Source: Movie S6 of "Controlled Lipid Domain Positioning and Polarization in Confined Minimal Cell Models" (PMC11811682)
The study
The authors make giant unilamellar vesicles (GUVs), cell-free lipid membrane spheres, from DPPC, DOPC and cholesterol. On cooling, the membrane can separate into liquid-ordered (Lo) and liquid-disordered (Ld) phases. They confine GUVs in microfluidic devices and follow the lipid domains.

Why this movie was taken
It applies the method to a chamber 30 µm high with 50 µm-diameter pillars in a square array. The GUVs are a DOPC-rich, Ld-rich mixture (probably DPPC/DOPC/Chol 30/45/25 mol %), heated to about 50 °C, introduced between the pillars, then left to cool to room temperature with flow stopped. If S6, the signal is Rhodamine-DHPE, which accumulates in Ld, so Ld is bright and Lo darker. Pillars are not labelled. One frame every 30 s for 1 h; printed clock 00:00 to 60:00 (min:s). Scale bar 50 µm.

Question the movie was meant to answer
How do the membrane phases and any lipid domains change over the hour, and how are they distributed in GUVs of different sizes and shapes?

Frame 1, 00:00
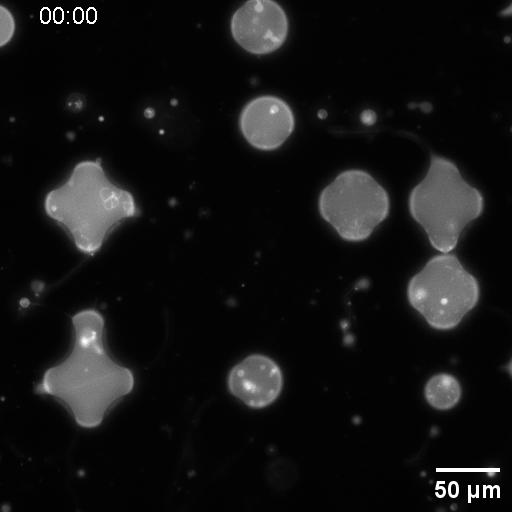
The system is a set of cell-free lipid membranes. Each GUV is a closed bilayer of unsaturated DOPC, saturated DPPC and cholesterol, with no proteins or cytoskeleton to organise it. When warm, these lipids mix in one fluid phase. On cooling, DPPC and cholesterol can pack into Lo domains within an Ld background. Line tension at the domain edges then favours rounding and merging, while bending costs and confinement could slow merging or bias where domains settle. The experiment asks how this plays out as membranes of different size and shape cool.

At present the membranes look mixed: assuming Rhodamine-DHPE, the dye is spread almost evenly over the broad faces, with no clear dark Lo patches, though domains too small to resolve can't be excluded. The brighter rims probably reflect side walls seen edge-on rather than Ld enrichment. Vesicles about 40 µm or wider must be flattened by the 30 µm ceiling, while the smallest large one, about 28 µm across, could fit nearly undeformed. The largest bulge into the gaps between unseen pillars, forming four-lobed outlines, one with a long arm. Bright spots and rings are probably enclosed vesicles or lipid aggregates, and the faint strands running from some GUVs are probably membrane tethers drawn out during loading.

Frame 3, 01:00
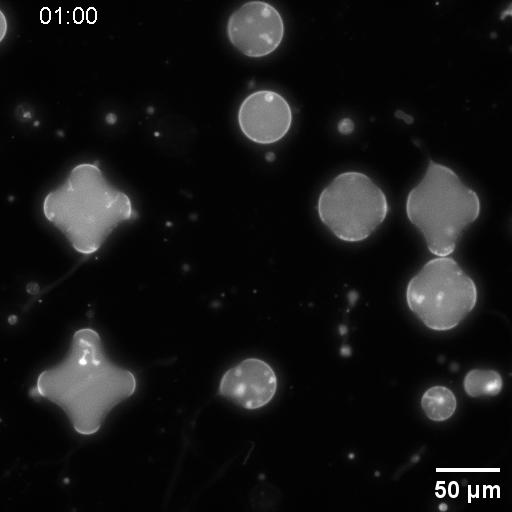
The membranes still look mixed, with no Lo patches on their broad faces. What changes is mechanical: the GUVs are relaxing from the shapes loading gave them. The long-armed GUV draws its arm back by roughly 13 µm, about 9 µm of it in the first 30 s, while its other lobes push out by 2–4 µm. Membrane tension and pressure differences are probably driving lumen fluid out of the overextended arm, and the fluid bilayer flows along with it. The long strand on one four-lobed GUV is reduced to a stub by 00:30, probably through tether recoil, though it may have left focus.

Loading has not fully settled: a small GUV appears between 00:30 and 01:00, its flattened sides suggesting it is wedged between two pillars, and free vesicles keep drifting. Enclosed lipid structures rearrange too. Crisper arcs at the lobe tips accompany sharper focus, so they are not good evidence of Ld sorting.

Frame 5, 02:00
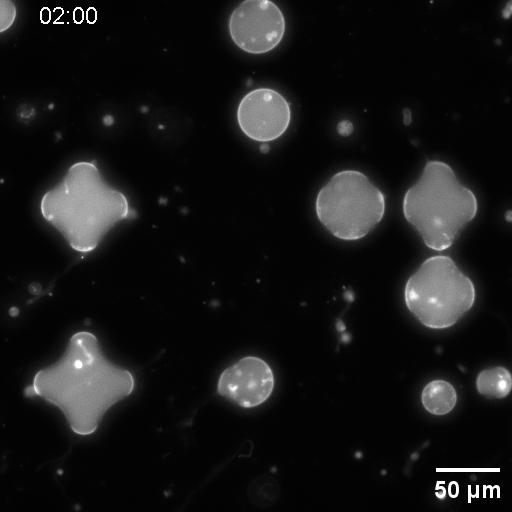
The membranes still look like one mixed phase, because the broad faces of round and lobed GUVs alike show no dark Lo patches. The GUVs are still settling mechanically, now more slowly. The four-lobed GUV with enclosed bright material in one arm withdraws that arm by only about 4 µm. The skewed, tether-bearing end of the uppermost GUV in the touching pair rounds into a lobe by 01:30, probably as tension evens out and bulges fill the pillar gaps.

Residual flow probably persists: several loosely held GUVs shift the same way by 01:30, then partly return, while lobed GUVs stay locked in place. The small pinched GUV ends about 11 µm along, so its wedging was not secure. The long strand from the spotted, teardrop GUV shortens sharply and another strand curls, which fits tethers losing tension, though focus contributes. Enclosed bright structures keep rearranging; they are not evidence of domains.

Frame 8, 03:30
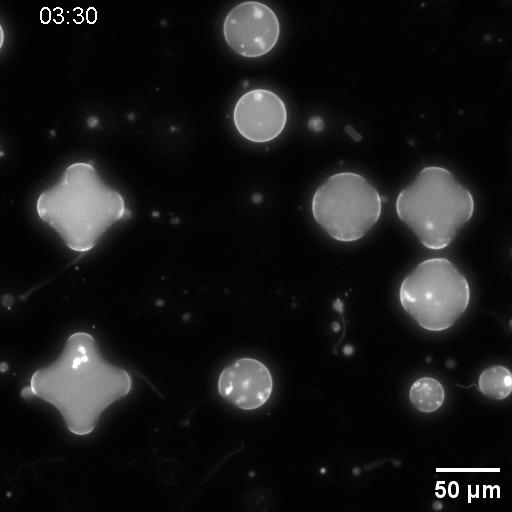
The membranes still look mixed as they cool. Broad faces of round and lobed GUVs remain even, with no resolvable dark Lo patches. The small round GUV below the touching pair looks mottled, but its spots are bright on a dimmer background, the reverse of what Lo domains in an Ld-rich membrane should look like; they are probably enclosed vesicles or aggregates. The rims look grainy, but too weakly to count as Lo domains.

Mechanical relaxation continues. The uppermost GUV of the touching pair draws in its upper lobe by about 3 µm and widens sideways by about as much, becoming more evenly four-lobed, probably as fluid and membrane redistribute from the overlong axis. The spotted teardrop GUV begins to round up, though its tapered side still bulges at 03:30. The small pinched GUV loses its flattened sides by 03:30, probably having slipped free of its pillar gap; it now shows a thin tail, likely a tether. Small free vesicles drift tens of micrometres, well beyond the shift shared by the whole field, so residual flow persists.

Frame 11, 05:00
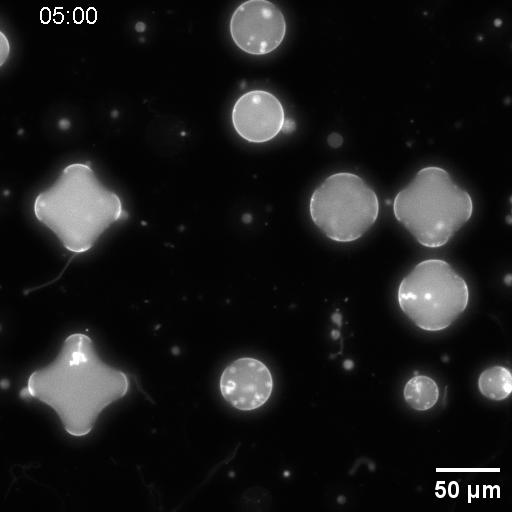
The lipids still appear mixed: neither the round nor the four-lobed GUVs show resolvable dark Lo patches on their broad faces. Their rims look beaded in places, most clearly on the lower lobe of the uppermost GUV of the touching pair. Small Lo domains breaking up an Ld edge could do this, but so could adhering or enclosed lipid particles, so it is not yet evidence of demixing.

Mechanical relaxation is nearly finished. That same GUV shortens by only about 2 µm and widens by 1–2 µm, opening a clearer gap from its partner. The spotted teardrop GUV completes its rounding by 05:00, as a closed membrane freed of a pulling tether would. The two most strongly lobed GUVs hold their dimensions, suggesting that membrane tension and pillar confinement are now close to balance.

Bright contents in the spotted GUVs keep rearranging without steadily merging, which fits mobile enclosed lipid structures. The tail noted on the formerly pinched GUV is no longer joined to it by 04:30, and a similar strand lies beside its mottled neighbour, so it was probably a detached or free lipid tubule.

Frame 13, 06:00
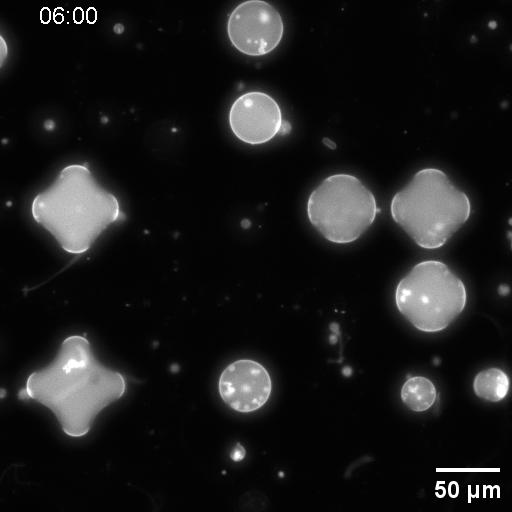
A candidate for Lo/Ld demixing appears in one GUV, the most strongly lobed one with bright enclosed material. Its face, even at 05:00, carries a faint dark patch near the base of one arm by 05:30, about 8 µm across at 06:00. A young Lo domain excluding Rhodamine-DHPE would look like this, its contrast probably diluted by the membrane above or below. A paler diagonal band shows up in the same 30 s, but a similar band crossed this face faintly in the first minutes and then faded. The band is therefore probably a fold or enclosed lipid sheet rather than a product of demixing. Its return together with the patch could also mean that this face has moved into focus. The other large GUVs still look mixed.

The lobed GUVs keep their outlines, so shape and confinement stay near balance. One small free vesicle goes from a round disc to a bar of similar length, which suggests a flattened, deflated vesicle tumbling edge-on. A new small vesicle also drifts in, so flow has not fully stopped.

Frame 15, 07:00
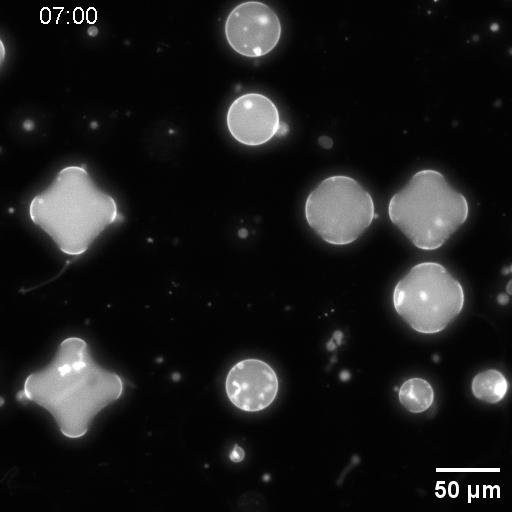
The membranes remain mostly mixed, and the evidence for demixing has not strengthened. In the most strongly lobed GUV, the faint dark patch persists at nearly the same place without obvious growth, and no second patch is resolved. A fluid Lo domain could be held there by shape or friction, but enclosed lipid or a fold could also make this contrast. The paler diagonal band stays straight for another minute, so a fold or enclosed sheet now looks likelier for it than a fluid domain, which line tension should round.

The lobed GUVs keep their outlines, while the spotted round GUV, not locked by pillars, moves about 7 µm relative to them, probably in residual flow. Its bright contents regroup, and those near the lower edge of the uppermost round GUV gather into a compact spot; clustering or overlap of enclosed lipid could explain this. The free bar-shaped vesicle broadens back to an oval, supporting the tumbling flattened vesicle interpretation. The four-lobed GUV's long tether bends but stays joined to its lobe, so it remains part of that membrane.

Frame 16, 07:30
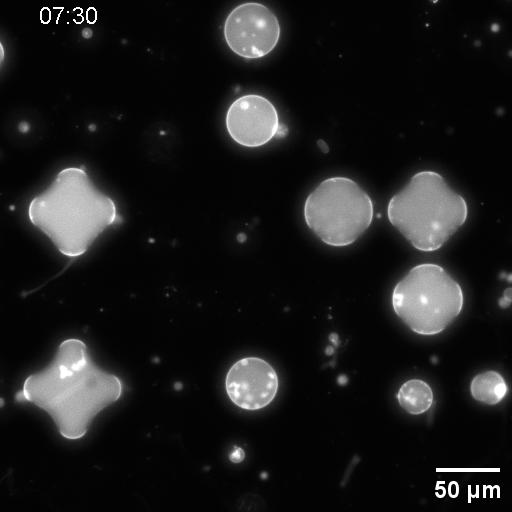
The membranes still show no spread of demixing. In the most strongly lobed GUV, the faint dark patch and the straight paler band keep their size and place relative to the arms, and the broad faces of the other large GUVs stay even. After two minutes without clear growth, the patch remains only a candidate Lo domain; an enclosed or adhering lipid structure could hold still in the same way.

Pillar-confined GUVs keep their outlines, so the movement is mostly in loose lipid. The bright structure at one side of the lower GUV of the touching pair changes from a solid crescent to a notched shape, and clusters in the spotted GUVs regroup, probably as enclosed vesicles or lipid sheets turn and shift. The free oval vesicle narrows again, consistent with tumbling.

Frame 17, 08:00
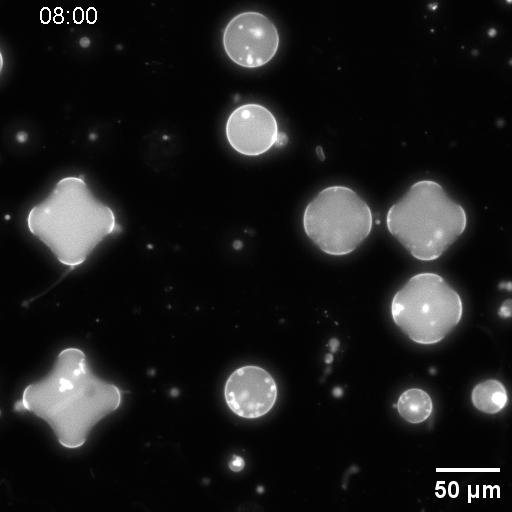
The membranes still show no clear advance in demixing. In the most strongly lobed GUV, the faint dark patch keeps its place relative to the arms, with no obvious growth or rounding, and the straight paler band persists. The patch therefore remains only a candidate Lo domain. The other large GUVs have no resolved dark patches. Round and lobed GUVs keep their outlines and shift together by about 7 µm, so this is drift of the device or stage rather than migration between pillars.

Loose lipid is still mobile. The mottled small GUV's bright contents now look concentrated near its centre, and the spotted round GUV's clusters regroup along its lower edge. Enclosed vesicles or sheets moving and overlapping would explain both better than domain coarsening. The free strand bends from nearly straight to hooked, as a flexible lipid tubule could in residual flow. The tumbling free vesicle narrows further and shows a brighter outline around a dimmer interior, which supports a flattened, closed membrane turning edge-on.

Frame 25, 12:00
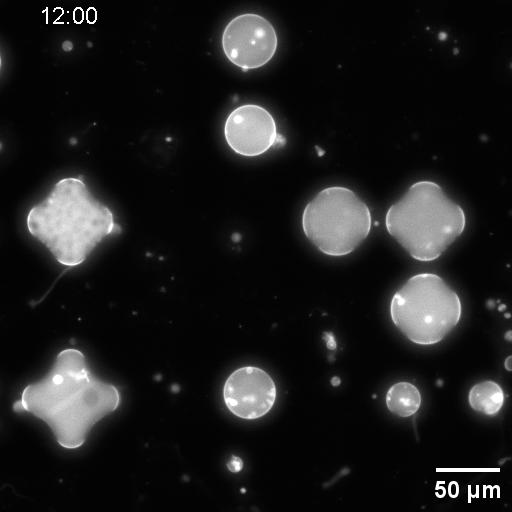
The membrane of the tethered four-lobed GUV has demixed. Its face is even at 10:00, perhaps faintly mottled at 10:30, and by 11:30 it is covered with dark patches, which stand out more at 12:00 as rounded spots several micrometres across. If Rhodamine-DHPE marks Ld, these are Lo domains of DPPC and cholesterol in a continuous Ld background. Their appearance across the face within about a minute fits many domains forming at once as cooling crosses this vesicle's miscibility temperature, with merging still incomplete.

In the most strongly lobed GUV, the candidate patch becomes darker and rounder and widens to about 12–13 µm. Line tension would round a fluid Lo domain in this way. However, a single patch widening slowly on an otherwise even face is unlike the many-domain burst in the tethered GUV, so an enclosed or adhering structure remains possible. The straight band persists, so it is probably a separate structure.

The other large GUVs, round and lobed, remain even. Vesicle-to-vesicle differences in lipid composition probably set when each demixes; lobed shape alone doesn't predict it. Outlines hold, so demixing has not visibly altered shape.

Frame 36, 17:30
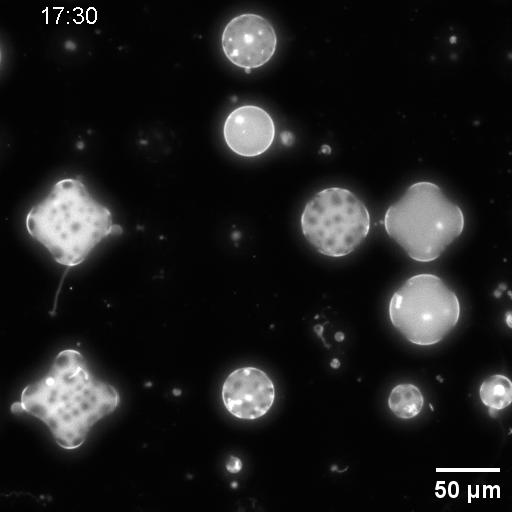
Demixing is now spreading from GUV to GUV, each crossing its miscibility temperature at its own time. The most strongly lobed GUV becomes mottled at 14:00–14:30 and is covered in dark Lo domains by 15:00. The round GUV beside the touching pair stays even until 15:30, then carries domains across its face by 16:30. The mottled small GUV also shows rounded domains by 16:30, and both spotted round GUVs show dark patches by 17:30. The touching pair and one round GUV remain mixed, so neither size nor lobing sets the order; composition probably does.

Domains then coarsen: in that round GUV they look fewer and larger within a minute, probably through collision and merging driven by line tension. In both demixed four-lobed GUVs, larger dark patches also sit in the lobes, perhaps because Lo domains collect or merge there.

The faint patch on the strongly lobed GUV does not become a large domain when its face demixes. It blurs into the mottling, and the domains left around its site are smaller and about twice as strong in contrast. An Lo domain already present should have grown first, so the patch was probably a different structure.

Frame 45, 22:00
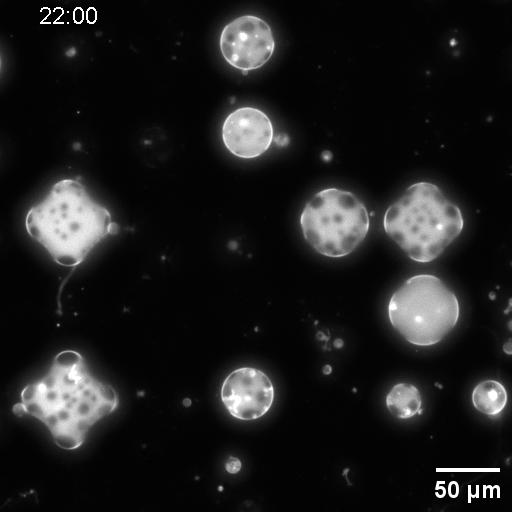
Demixing reaches two more GUVs. The upper member of the touching pair is still even at 19:00, mottled by 20:00 and carries distinct dark Lo domains by 21:00. The round GUV that had stayed mixed develops a few faint patches from about 20:00. The lower member of the pair remains even, although it should be at nearly the same temperature as its demixed neighbour, supporting composition as the main control.

Coarsening is now uneven within each vesicle. In the broad round GUV, domains become fewer, and the largest gather around the periphery while smaller ones remain centrally. The most strongly lobed GUV gains a wide Lo patch in its upper lobe by 20:30, and its lower lobe darkens too. Lo is generally stiffer than Ld, so bending alone would favour the flat faces. Merging is probably faster on the free side walls, while thin water films against floor and ceiling slow domains on the faces. Capture of domains by the lobes remains possible.

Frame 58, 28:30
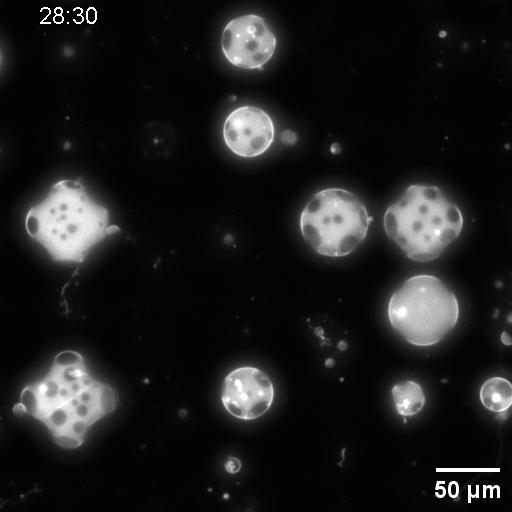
Phase separation is now mainly coarsening, and Lo membrane is taking over the lobes. In the most strongly lobed GUV, the right lobe becomes a continuous dim cap by 25:00, and by 28:30 all four lobes hold broad Lo areas. The upper member of the touching pair fills its lower lobe similarly by 27:30. The tethered GUV's lower lobe loses its bright rim by 26:30 and its right lobe by about 28:00. These lobes have not retracted: in the two-dye companion recording of the same vesicles, NBD-PE still outlines them, so dye-poor Lo covers them.

Line tension could favour this, because a boundary placed where a lobe narrows is short. The authors' Lo-rich vesicles in straight channels do the reverse, collecting Ld in their curved end caps. The minority phase apparently takes the caps, whichever phase is stiffer.

Small central domains on the tethered and broad round GUVs barely move or merge, while peripheral ones enlarge, supporting slower coarsening against floor and ceiling. The round GUV with faint patches now has clear Lo domains, confirming late demixing. Some small free vesicles look half bright, half dark, suggesting one domain of each phase. The touching pair's lower member remains mixed.

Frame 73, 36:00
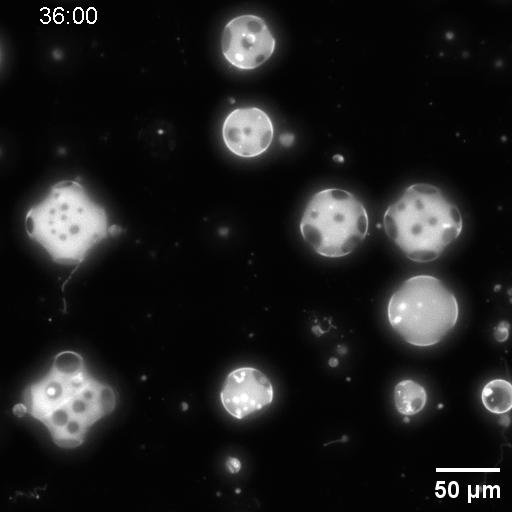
Lo membrane is still collecting at the vesicle edges and lobes, with coarsening now clearly slower, and capture can be seen directly. In the most strongly lobed GUV, a face domain beneath the upper neck slides into the lobe and joins its Lo cap by about 30:30; the enlarged cap then ends near the narrow neck, where a boundary is short. In the upper member of the touching pair, one small Lo domain moves off the lower face toward the rim around 33:30 and is gone by 34:00, probably merged into a peripheral cap. By 36:00 all four of its lobes carry Lo patches.

Some caps also close. The most strongly lobed GUV loses the bright Ld rim of its left lobe by 34:00, and the spotted lower round GUV loses part of its rim by 34:30, leaving a chord-like edge. The broad round GUV's upper-left edge patch disappears by 35:00, probably by merging, while one central domain moves nearly 10 µm outward. So lobes are not required, and not all central domains are immobile. By contrast, the tethered GUV's small domains keep almost the same pattern, consistent with strong drag or pinning near the floor or ceiling.

The pair's lower member stays mixed, and large-GUV outlines hold.

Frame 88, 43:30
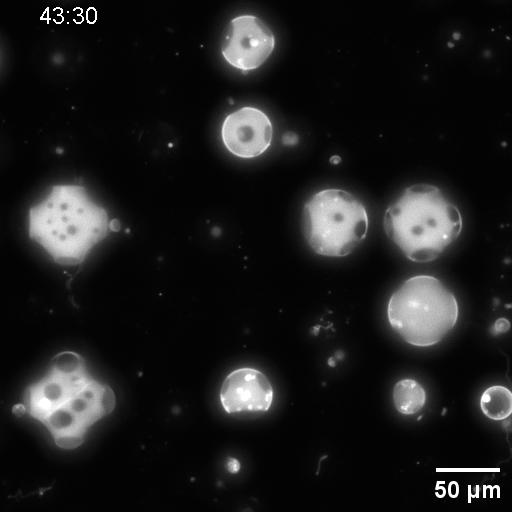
Coarsening is now dominated by individual Lo mergers and the completion of peripheral Lo caps, consistent with line tension shortening the Lo/Ld boundary. In the upright pair's lower round GUV, two central domains fuse into one by 38:30, which then stays central and rounds to about 12 µm. In the most strongly lobed GUV, two neighbouring lower-face domains touch at 38:30 and are one broader patch by 39:30. So face domains can merge in place.

Others are captured at the edge. In the upper member of the touching pair, a face domain moves off at 36:00 and has joined the upper lobe's cap by 37:30. In the broad round GUV, the domain that had moved outward joins the left edge patch by 39:30, and a broad dim cap covers that side by 40:30, so pronounced lobes aren't needed.

The tethered GUV loses the bright rims of its upper and left lobes between 37:30 and 38:00, leaving straight edges. Because NBD-PE still outlines both lobes in the companion recording, Lo has spread over them and its boundary now crosses at the neck.

The tethered GUV's face domains still hardly move, while the touching pair's lower member remains mixed.

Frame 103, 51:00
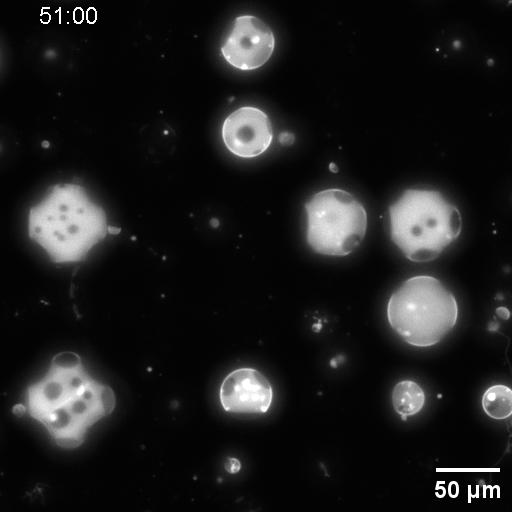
Lo coarsening continues one merger at a time, mainly at the vesicle edges. In the broad round GUV, the last central domain holds position until about 46:30, then moves outward and joins the upper edge patch by 50:30, another direct case of peripheral capture. Its separate right-edge patch disappears too, probably by joining a neighbour.

The upper member of the touching pair loses the bright Ld rim of its upper lobe by 45:30 and of its left lobe by 50:30, leaving straight edges. Each rim vanishes within 30 s, so the last Ld strip was probably replaced as Lo patches joined across the lobe, moving the boundary to the neck. NBD-PE in the companion recording still outlines these lobes, so they have not retracted.

Its two face domains barely move, and the tethered GUV's central domains mostly keep their pattern, though two now touch, so face coarsening remains slow. The most strongly lobed GUV's straight band persists while bright bodies settle along it, supporting enclosed lipid. The pair's lower member remains mixed, so composition probably keeps it above its miscibility temperature.

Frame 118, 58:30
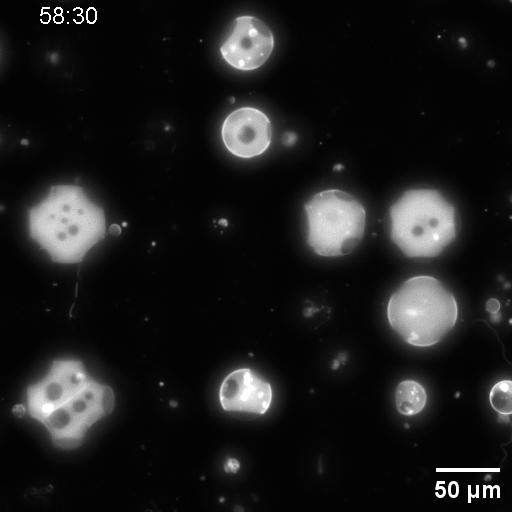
Lo caps finish sealing off the lobes, leaving dye-rich Ld mainly on the flattened faces. In the upper member of the touching pair, the lower lobe loses its bright rim at 53:30–54:00 and the right lobe by 54:30, giving an octagonal outline. The most strongly lobed GUV keeps its upper lobe's rim at 57:00 but loses it by 57:30. Each loss is abrupt, consistent with a last Ld strip withdrawing so that one short boundary crosses the neck. The lobes themselves stay: a faint cap first lingers beyond the pair member's lower edge, and NBD-PE still outlines every lobe of these GUVs in the companion recording.

Similar openings in the broad and spotted round GUVs show that deep lobes aren't needed. On the tethered GUV, two touching domains fuse by about 52:00 and one edge domain vanishes, probably into a cap; the other face domains barely move.

The pair's lower member remains mixed in both dyes, and the strongly lobed GUV's band persists unchanged, unlike the domains around it.

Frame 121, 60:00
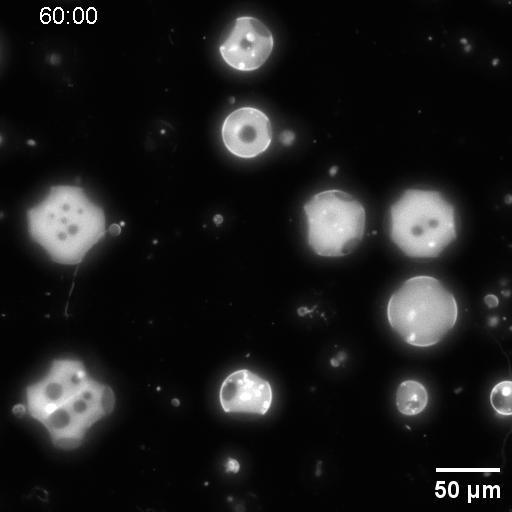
The membranes have settled into a slowly evolving two-phase state: over these 90 s no domain clearly merges and no new lobe loses its bright rim. The tethered GUV keeps its cluster of small face domains, the upper member of the touching pair keeps its two, and the strongly lobed GUV keeps its larger ones. Several Lo domains per vesicle is not the lowest-energy arrangement, since one boundary would be shorter, so coarsening is probably stalled by drag or pinning near floor and ceiling.

In the strongly lobed GUV, the right and lower lobes still show faint caps beyond the bright Ld edge, and the companion recording shows NBD-PE around all its lobes. The caps are therefore Lo membrane, not empty space left by retraction.

The pair's lower member stays mixed to the end. Its central bright streak tilts and shortens while a second bright body near its lower edge stretches and then compacts, so enclosed lipid is still mobile. Across the hour, composition probably decided whether and when each GUV demixed, while shape and confinement influenced where Lo collected.

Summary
The GUVs are fluid bilayers whose lipids mix when warm and separate into Lo and Ld on cooling. Line tension then drives Lo domains to round, merge and shorten their boundaries, while confinement probably shapes where and how fast they do so. For about 5 min the still-mixed membranes mainly relaxed mechanically, withdrawing overextended lobes. The tethered four-lobed GUV demixed first, by 11:30, with many dark domains covering its face. A two-dye companion recording shows the same vesicles, which supports reading bright as Rhodamine-rich Ld and dark as Lo. The most strongly lobed GUV followed by 15:00, the broad round GUV by 16:30 and the upper touching-pair member by 20:00–21:00.

Domains then merged, and several were seen to slide into peripheral patches. From about 25:00 to 57:30, lobe after lobe lost its bright rim, often within 30 s, as Lo covered it and the boundary moved to the neck, leaving Ld mainly on the flattened faces. The lobes did not retract, because NBD-PE still outlines them. By 60:00 several vesicles still held multiple face domains, so coarsening was slow or stalled. The pair's lower member never visibly demixed.

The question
The movie answers it partly. The change over time is clear: membranes are even at 05:00, one is patchy at 12:00, most large GUVs have rounded domains by 36:00, and by 60:00 there are fewer domains and broad Lo-covered edges. In lobed GUVs, Lo ends up in the lobes as well as in small face domains; rounder GUVs keep central domains, edge caps or both. Thus peripheral Lo doesn't require deep lobes, and neither size nor lobing predicts when demixing starts. A firm effect of size or shape isn't established: there are few vesicles, and composition may vary.

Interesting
1. Lo collects in curved lobes, although Lo can be about three times stiffer than Ld [PMC4472082] and stiffer membrane tends to settle where curvature is low [PMC7474073]. In the authors' straight-channel movies Lo also caps Ld-rich vesicles, whereas Ld caps Lo-rich ones. So the minority phase takes the caps, which fits boundary shortening outweighing bending. Phase boundaries also settled at necks of vesicles on dumbbell scaffolds [PMC7474073]. The pattern is secure; the cause is likely but untested. Varying pillar spacing would vary neck length.

2. The tethered GUV's face domains keep nearly the same pattern from 28:30 to 60:00, with few mergers. Face domains also persist to 60 min in the straight channels, whether Lo or Ld, so the stall isn't special to Lo or to lobes. Drag in thin water films or pinning could hold them, but elastic repulsion between slightly bulging domains is possible. Tracking domains in taller chambers and after osmotic changes could separate these.

3. One GUV stays mixed, in both dyes, beside a demixed neighbour at probably similar temperature. Different composition is likely. A few vesicles nearby show almost only NBD-PE, so the vesicles do differ in dye content at least; tension or domains below resolution could contribute. Cooling further, then reheating, would give each vesicle's miscibility temperature; varying illumination would test whether dye-driven lipid oxidation alters it.

